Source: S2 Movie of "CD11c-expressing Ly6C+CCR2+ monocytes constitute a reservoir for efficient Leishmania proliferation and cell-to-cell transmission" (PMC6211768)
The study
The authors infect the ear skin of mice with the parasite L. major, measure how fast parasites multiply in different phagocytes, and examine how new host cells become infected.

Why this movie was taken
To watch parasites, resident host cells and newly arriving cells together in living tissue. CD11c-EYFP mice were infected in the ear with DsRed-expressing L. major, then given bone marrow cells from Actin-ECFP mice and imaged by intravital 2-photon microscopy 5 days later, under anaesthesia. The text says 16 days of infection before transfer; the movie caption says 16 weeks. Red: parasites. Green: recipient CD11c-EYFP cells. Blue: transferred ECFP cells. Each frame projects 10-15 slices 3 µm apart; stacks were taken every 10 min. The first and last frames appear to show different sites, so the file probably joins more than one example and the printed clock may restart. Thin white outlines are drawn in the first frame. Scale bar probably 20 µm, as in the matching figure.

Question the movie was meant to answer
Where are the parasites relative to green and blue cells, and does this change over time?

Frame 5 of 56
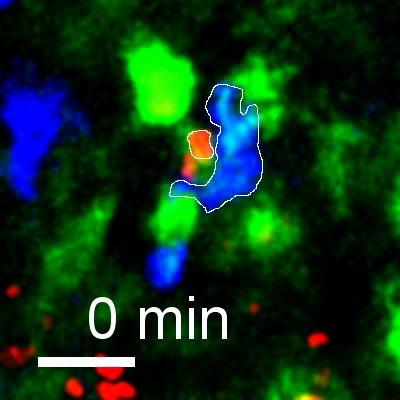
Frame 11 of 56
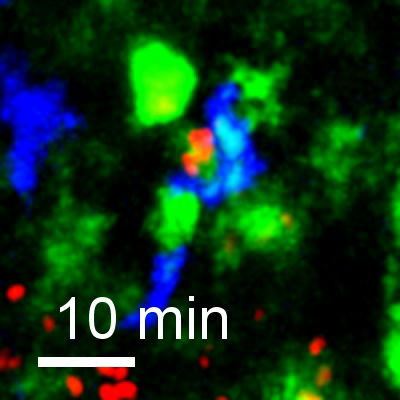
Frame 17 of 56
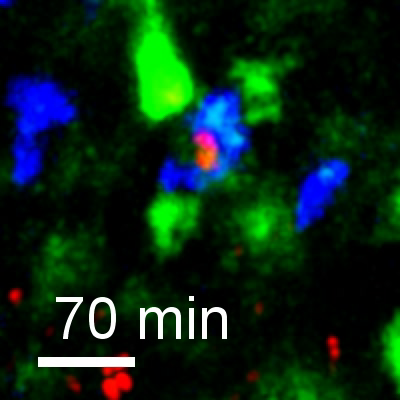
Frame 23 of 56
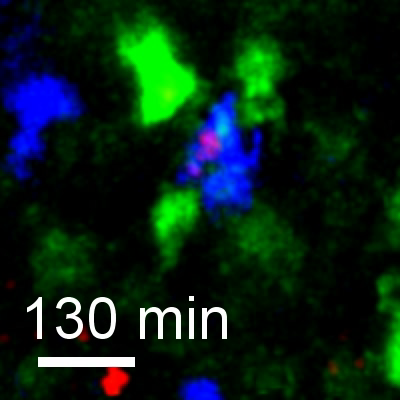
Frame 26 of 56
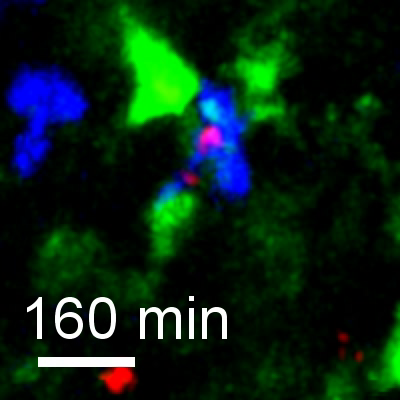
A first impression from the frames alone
A weakly EYFP-positive, ECFP-poor pocket beside the parasites seems to go from outside the newcomer to inside it. Seen: at 0-10 min a dim EYFP pocket, roughly 4-5 µm across if the bar is 20 µm, lies between the parasites and the inner edge of the newcomer. A similar pocket lies in its concavity at 40 min and is surrounded by ECFP at 100-140 min, still just below the parasites. Inference: if it is one object, the newcomer took up part of the CD11c host along with the parasites, which would favour engulfment of an infected host fragment over capture of bare amastigotes. An underlying CD11c cell or a gap between cell lobes could look the same, and the pocket is not clear in every frame.

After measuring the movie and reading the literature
Green host patch only looks swallowed when flattened
In one parasite transfer, a dim green patch looks swallowed by the newly arrived cell in the flattened movie, but the one published single slice from an apparently enclosed period shows it outside that cell, so it is probably host material left alongside.

When an infected skin phagocyte hands its parasites to a newcomer, does the newcomer also swallow a piece of the old host? In one transfer, the first reader saw a dim green pocket by the parasites that seemed to pass from outside the blue newcomer to inside it. Everything here concerns that one event. The decisive test, the raw stack at 40 and 130-140 min when the ring is fullest, cannot be run.

The pocket is real. It starts green and almost free of blue, and the spot stays above background in 17 of 17 time points. Bleed-through is unlikely: isolated parasites and a saturated blue cell elsewhere carry almost no green, and gaps in that cell are dark.

The passage is weaker. The pocket begins in the newcomer's concavity, is ringed at 40 min, obscured at 50-90 min, partly open at 100-120 min, nearly ringed at 130 min and partly open again at 150 min. That is a changing outline, not a clear one-way entry.

The paper's Figure 7C shows this event in single slices. The patch lies just below the parasites in three of three. The only slice from an apparently enclosed period, 100 min, puts it outside the blue outline, and the side view shows a long streak reaching past the newcomer in depth, with blue above and at one side only. This meets the first reader's own refutation test, at that one time.

Movement is suggestive only. The pocket moved less than a synthetic pocket tied to the parasites in every window tested, but the amount depends on the window, and its vertical steps correlate positively with those of the parasites. Partial movement with them is not excluded, and I withdraw my earlier statement that it follows neither cell.

My reading is that the patch is the original host, or a CD11c cell touching it, lying alongside, and that flattening the stack draws most of the ring (about 62%). In Example 2 the host's green also stays put, and no pocket appears in the blue cell. Who owns the patch, and how the parasites crossed, are untested.

The wider idea is already in print. In 2023 the same group reported that infected newcomers hold more host-derived YFP and that transfer shows no detectable extracellular state; the source paper saw whole hosts eaten after parasite transfer in culture. Host-fragment uptake is therefore plausible in general, but this pocket is not good evidence for it. A brief engulfment near 130 min remains possible.

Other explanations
1. Newcomer engulfs an EYFP host fragment with the parasites, about 15%. For: ringed in projection at 40 and 130 min; partial co-movement in y; infected newcomers carry more YFP in PMC10443809. Against: outside the newcomer in the 100 min slice; reopens; moves less than the parasites.
2. Separate uninfected CD11c cell or process touching or under the newcomer, about 20%. For: long in z; other dim EYFP cells near. Against: at 0 min it is continuous with green around the parasites.
3. Bleed-through or simple gap, about 3%. Against: channel controls. This does not clear the separate green spot within the ECFP-rich upper lobe (Fig 7C XZ), where bleed-through or overlap is not excluded.

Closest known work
Nearest, opened: PMC10443809, same group, same CD11c-YFP / actin-CFP / DsRed L. major imaging design. It reports direct transfer, YFP drop with CFP rise around the parasite, and more YFP in infected newcomers by flow cytometry, read as uptake of host material. Left as new: only a possible visible host pocket in one projected event, which the slice does not support. Its figures were not viewed, so whether it reuses this event is unknown.
PMC6211768, opened: source; original host often phagocytosed after parasite transfer in vitro.
PMC7660907, opened: transfer from, and efferocytosis of, infected neutrophils by dermal macrophages; different donor and stage.
PMC4786427, opened: trogocytosis-associated bacterial transfer with cytosol; different pathogens.
PMC6499538 and PMC3280984, abstracts only: donor membrane around Francisella; dendritic cells capturing infected neutrophils.

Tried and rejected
My first statement that the pocket's steps follow neither parasites nor newcomer was too strong: it used x only and one 34 px fixed window. A repeat with 3 window sizes, two window types and a moving synthetic pocket showed window dependence and positive y-step correlation. No stationary synthetic control was run for the following window.
Wide-window pocket finding locked on to the lower EYFP cell or background ('min' track) and was discarded. Registration drift was mostly below 1 px, but several frames gave 2-4.6 px in y, where the large green cell changes shape; positions were not corrected for it. Held or duplicate frames were excluded. Absolute EYFP was not used as uptake because tissue green falls from 29 to 12. A search for the L. amazonensis extrusion paper did not return it.

